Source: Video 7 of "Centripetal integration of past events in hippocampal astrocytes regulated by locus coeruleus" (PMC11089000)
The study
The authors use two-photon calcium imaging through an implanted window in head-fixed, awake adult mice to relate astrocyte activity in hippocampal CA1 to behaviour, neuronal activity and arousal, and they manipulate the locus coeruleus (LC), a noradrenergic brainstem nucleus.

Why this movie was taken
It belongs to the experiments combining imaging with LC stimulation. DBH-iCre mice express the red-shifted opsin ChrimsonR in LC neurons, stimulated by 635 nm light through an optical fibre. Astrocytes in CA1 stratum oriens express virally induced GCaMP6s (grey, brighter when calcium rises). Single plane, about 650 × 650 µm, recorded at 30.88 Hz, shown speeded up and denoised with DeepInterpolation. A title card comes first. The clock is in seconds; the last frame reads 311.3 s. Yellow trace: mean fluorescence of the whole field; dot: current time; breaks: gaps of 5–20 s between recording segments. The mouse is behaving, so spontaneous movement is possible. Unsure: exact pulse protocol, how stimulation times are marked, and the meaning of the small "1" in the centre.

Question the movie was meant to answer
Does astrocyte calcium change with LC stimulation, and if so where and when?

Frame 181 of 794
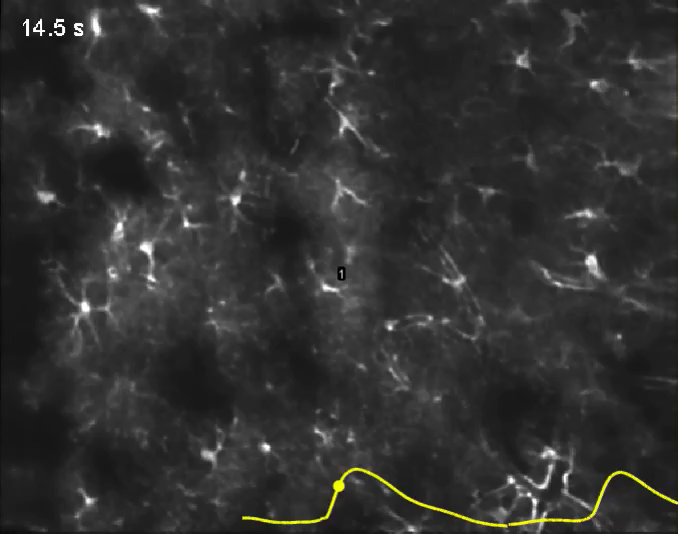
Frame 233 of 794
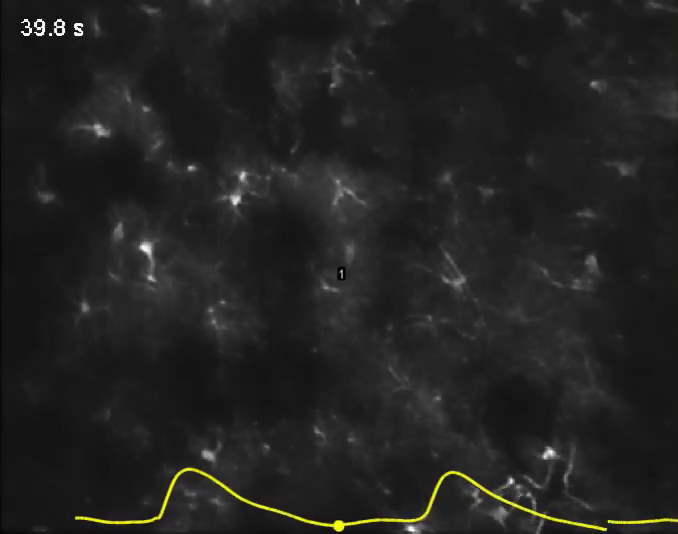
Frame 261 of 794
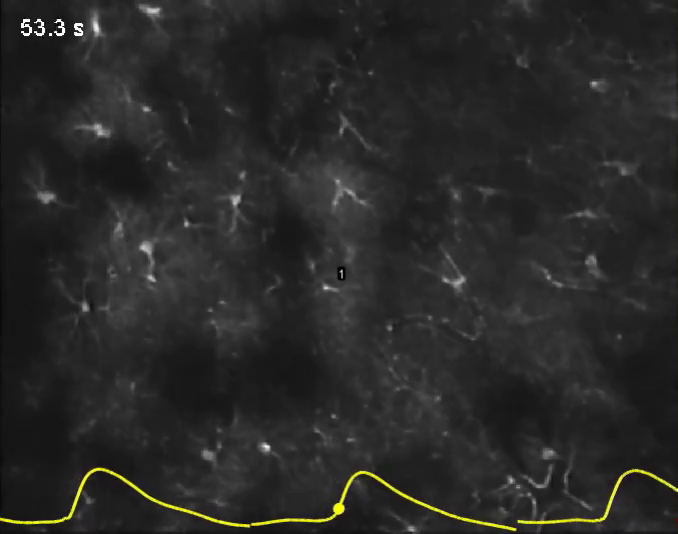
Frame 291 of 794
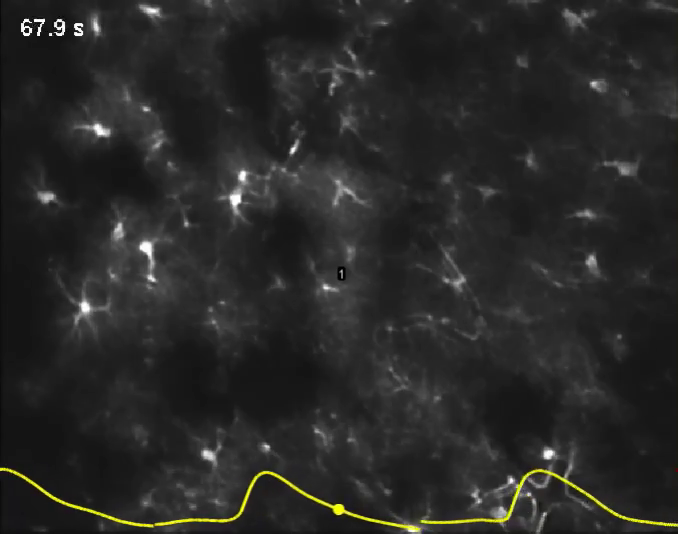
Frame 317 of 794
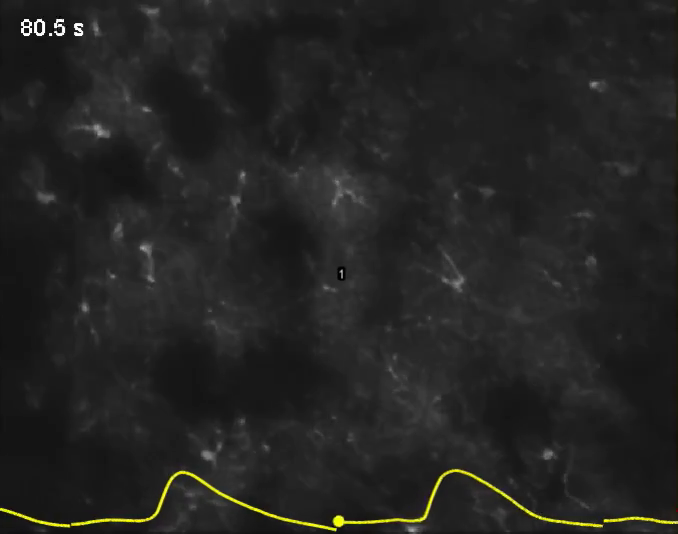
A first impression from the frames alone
Calcium moves inward: processes and haze rise first, the soma follows and outlasts them. In all eight recorded surges this cell's branches and haze lead its soma by roughly half a second, while the soma peaks later and fades after the outer processes (for example 53.3 to 59.2 s, 134.8 to 146.5 s and 208.5 to 215.3 s). The order repeats under a defined LC trigger, so it looks like a property of the cell and not of one behavioural episode. It suggests that processes collect the noradrenergic input and the soma integrates it after a delay. In cortex, locomotion-evoked astrocyte calcium also starts in distal processes. Some other somata rose with the haze, so inward flow may depend on the cell. The lag is near the sampling limit of this speeded movie and may be affected by temporal denoising.

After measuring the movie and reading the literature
Star cells light up from branches inward
After each of eight pulses to the brain's arousal centre, the calcium rise in one hippocampal astrocyte began in its fine outer mesh and reached the cell body just under or about a second later; this inward order is the main result of the source paper.

What these movies cannot test comes first: the cause. They hold no receptor block, no LC-off condition and no graded pulses, so noradrenergic input to processes and integration at the soma rest on the paper.

An astrocyte spreads a fine mesh of processes, the gliapil, around a small cell body. The first reader saw the periphery of a star-shaped cell brighten before its soma, and the soma stay bright longer, in all eight surges.

The order is there. Each surge follows a white stimulus mark. The star's soma core reached half-rise after its haze in 8 of 8 surges, by 0.48 s on average, and half-decay later in 8 of 8; its peak was later in five and tied in three. The core clips at the display ceiling. In unclipped pixels around it the rise lag stays positive in 8 of 8, at 0.6-1.3 s depending on the haze region; the decay lag shrinks and holds in 8 of 8 or 7 of 8. Three neighbours gave 23 of 24 later rises.

One part of the description fails. Thick branches do not lead the soma core, which was later in only 4 of 8 surges. The leader is the fine mesh. Nor is the order universal: 39 of 56 unclipped bright spots rose later than their surroundings and 47 decayed later, so 17 did not lag at half-rise. Dim and bright non-soma controls showed no rise lag (27 and 30 of 60).

It repeats. The stimulus average of the same data gives 3.39 s for unclipped soma-region pixels against 2.37 s for haze. An independent spontaneous movie gives later somata in 56 of 80 spots. In the movie that shows raw and denoised versions together, 4 of 4 cells lag by about 4-5 s denoised; three lags are identical in raw data, and the fourth is noisy. Denoising is therefore an unlikely source.

Inward propagation explains this best. Slower calcium handling in the soma, without a travelling signal, is not excluded here.

None of it is new. It is the title result of the source paper. Fig. 7 plots it for LC stimulation, with half-rise near 3.5 s at the soma and 2.5 s outside. Fig. 5 shows it in 82 astrocytes, Extended Data Fig. 9 shows somatic persistence, and Extended Data Fig. 4 marks somata that do not lag. Fig. 8 shows that prazosin reduces LC-evoked signals. Cortical studies report arbor-first calcium with other triggers. A shortening of somatic persistence over repeated stimuli is too weak to claim. Interest as a new finding is low.

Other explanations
1. Display clipping: real, makes the core look early at half-rise and long-lasting. Excluded as the cause of the order, 8/8 in unclipped pixels. Under 5% as whole explanation, but it inflates persistence.
2. Temporal denoising: tested on Video 6. Raw and denoised lags are identical in 3/4 cells (4.88, 4.07, 4.88 s); in the fourth, raw gives 8.14 s at low correlation (0.66) against 4.88 s denoised, and smoothed raw gives 4.88 s. This rests on few events. The raw data of this movie were not available; Fig. 7j uses raw data. Under 5%.
3. Out-of-focus haze: mixing would shrink the lag; subtracting haze lengthens it (2.81-4.47 s). Under 5%.
4. Brightness bias: 60 bright non-soma spots give 30/60 positive, 0.00 s. Under 5%.
5. Slower somatic calcium handling or indicator behaviour without a travelling signal: not excluded by one plane at this sampling; about 20-25%.

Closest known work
Nearest: PMC11089000 (source, opened): same movie and same claim, over more cells and mice. Nothing is left as new.
PMC10278990 (opened at passages): somatosensory cortex, locomotion; distal processes first, then soma as integrator and amplifier. Differs in region and trigger.
PMC11649242 (opened at passages): cortex, hindpaw stimulation; arbor first, soma above a 23% threshold, then outward spread, requiring IP3R2. Differs in region and trigger; cites the source as the centripetal model.

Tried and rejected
Soma-core half-rise alone: clipping gives a false early centre. Peak time: too coarse, per-surge median lag 0 s. 'Branches lead soma' for thick branches: not supported, core later in 4/8. Habituation of persistence: too weak to claim. Denoising and brightness bias: tested, not the cause. Literature search on LC-evoked compartment delay found only the source as a direct match.

